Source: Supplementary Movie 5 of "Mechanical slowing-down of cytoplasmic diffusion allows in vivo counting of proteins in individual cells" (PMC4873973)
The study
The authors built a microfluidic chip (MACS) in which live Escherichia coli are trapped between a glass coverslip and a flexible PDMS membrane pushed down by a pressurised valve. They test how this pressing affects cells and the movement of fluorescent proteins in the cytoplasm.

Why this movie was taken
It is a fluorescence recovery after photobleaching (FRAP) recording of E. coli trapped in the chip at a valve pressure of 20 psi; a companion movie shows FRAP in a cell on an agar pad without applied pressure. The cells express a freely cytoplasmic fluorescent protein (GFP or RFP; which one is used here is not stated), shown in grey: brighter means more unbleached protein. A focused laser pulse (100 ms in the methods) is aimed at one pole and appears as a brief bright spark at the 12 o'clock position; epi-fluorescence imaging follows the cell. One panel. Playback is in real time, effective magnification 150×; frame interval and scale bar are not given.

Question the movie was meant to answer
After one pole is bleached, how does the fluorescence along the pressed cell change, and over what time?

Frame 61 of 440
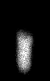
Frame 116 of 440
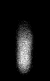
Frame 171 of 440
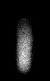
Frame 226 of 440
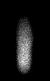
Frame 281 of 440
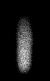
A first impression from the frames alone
One slow diffusion rate reproduces edge softening, far-pole loss and cell-length levelling. The frames show a step at frame 61, a smooth gradient by 171 and continued levelling. I compared the third-by-third values in the notes with the textbook solution for a closed one-dimensional rod bleached over one third. A single first-mode decay time of about 290 frames predicts targeted-to-far differences near 75, 62, 52, 43, 35 and 29% of the original signal at frames 116, 171, 226, 281, 336 and 391. The notes give about 71, 60, 50, 40, 35 and 28%. The amplitude is not fitted; it comes from the bleach geometry. Short-distance and whole-cell mixing therefore seem to share one diffusivity. That suggests a uniformly slower but still liquid-like medium, rather than a glass-like mesh in which mobility falls with distance, or a trapped fraction. This is stronger evidence than the late decay alone, and it also explains frame 336, which the notes thought might be a lagging population. The fit is rough: I used rounded values and an idealised rod.

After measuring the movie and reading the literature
Pressed bacterium's protein spreads at roughly one rate
In the one squeezed E. coli cell filmed, refilling after one end was bleached follows roughly one slow diffusion rate for about 320 frames, with small misfits and an unexplained speed-up in the last 60 frames; the source paper already uses this one-rate model.

What could not be tested comes first. Only one pressed cell was filmed with this method, with one protein, in a display-clipped movie. There is no second pressed cell, no second probe size and no recorded frame interval. And two checks went against the claim. A strictly constant diffusivity is formally rejected even in its best stretch (chi2 3.37 against 1.86 in matched simulations), and it fails plainly after frame 380.

When a soluble protein is bleached at one end of a rod-shaped bacterium, unbleached copies wander in from the other end. In a uniform fluid, one diffusivity should explain both the early softening of the bleach edge and the slow levelling of the cell. The first reader inferred this from six rounded numbers.

Those numbers hold. Fitting the whole axial profile in a closed rod, one diffusivity of about 0.63 px2 per frame reproduces frames 61-380 with residuals mostly of 1-2.5%. Frame 336 is not a lagging population. Mobility does not fall with time: the fitted exponent is 1.09-1.11, and simulations show that 0.9 would have been noticed. A trapped pool of 10% would also have been noticed at the assumed black level; 4-8% fits slightly better than none but depends on that unknown level, as does a modest spread of diffusivities. The unpressed agar cell, 1 of 1, is also consistent with one rate, about 140 times larger per frame if the two movies share pixel size and frame interval.

After about frame 380 the remaining gradient vanishes about three times faster, far outside simulated one-rate noise. Bleaching did not speed up threefold, so lost frames are unlikely, and the outline is unchanged. But a tilt of a few percent fits the change as well as diffusion does, and a left-right gradient that diffusion should erase wanders in the same frames. I favour drift, with relief of compression second; neither is shown.

What is seen is a roughly uniform, much lower effective diffusivity in this cell. Why it is lower, and whether the medium is liquid or glass-like, is untested, because glass-like slowing depends on probe size.

It is not new. The source paper sets measured and simulated one-component kymographs side by side for a 5 psi cell and tabulates D at 20 psi beside what appears to be this very cell. A later study of compressed E. coli found that particle mobility drops while the exponent barely changes. What remains is a stricter check of one cell and an unexplained late speed-up.

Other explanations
1. Subdiffusion / mobility falling with time: about 0.03; exponent above 1 where 0.9 would have been detected. 2. Small trapped or slower pool (about 4-8%, or modest spread of D): about 0.2; improves chi2 at every offset, but cannot be told from offset error, and shorter windows give 12-15%. 3. Slower far end: about 0.1; three-zone far-zone D is 0.23 (61-220), 0.43 (221-380), 0.03 (331-380) but 0.55 over 61-380; unstable. 4. For the misfit and late speed-up, as separate question: (a) illumination, focus or tilt drift, about 0.5: a tilt fits the late change about as well as diffusion (rms 0.0142 against 0.0135), and a transverse gradient, which should relax in about 23 frames (inference), moves 0.010 to 0.030 to 0.008 in frames 341-440; against, pre-bleach axial tilt stayed within 0.005. (b) lost frames, about 0.1: no duplicates, bleaching 0.00018 to 0.00020 +- 0.00005 per frame, not threefold. (c) real rise in mobility, for example pressure relief, about 0.3: outline unchanged, cell height and pressure not recorded. Remaining 0.1 unknown.

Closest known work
Nearest: PMC4873973 (opened, source): same method and one-component model on a pressed cell; differs in showing a 5 psi cell. PMC6200837 (opened, passages): compressed E. coli, cytoplasmic particles keep exponent (0.75 to 0.72) while D_app drops 0.0092 to 0.0016; concludes compression mainly changes viscous, not elastic, properties; differs in tracking larger particles, whose motion is subdiffusive. PMC3182251 (opened, passages): long-axis FRAP profiles of GFP in E. coli under osmotic upshift; osmotic, not mechanical. Left as new: only a stricter check of one 20 psi cell (no time-slowing exponent) and one unexplained late speed-up.

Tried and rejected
Display offset as the source of the roughly single rate: D 0.60-0.66 for offsets 0-30, but the trapped-pool and two-population answers do depend on offset. Lateral drift, growth or clear defocus: widths, edges and side sharpness stable to a few tenths of a pixel. Duplicate frames: none. Exponents 0.8-0.9 and trapped pools of 10% or more: would have been seen in simulation, at the assumed offset of 15. Lost frames as cause of speed-up: not supported. My first draft called the single-D fit better than it is and cited a check for simulated window rates, which were rounded there; a check gives them in full.

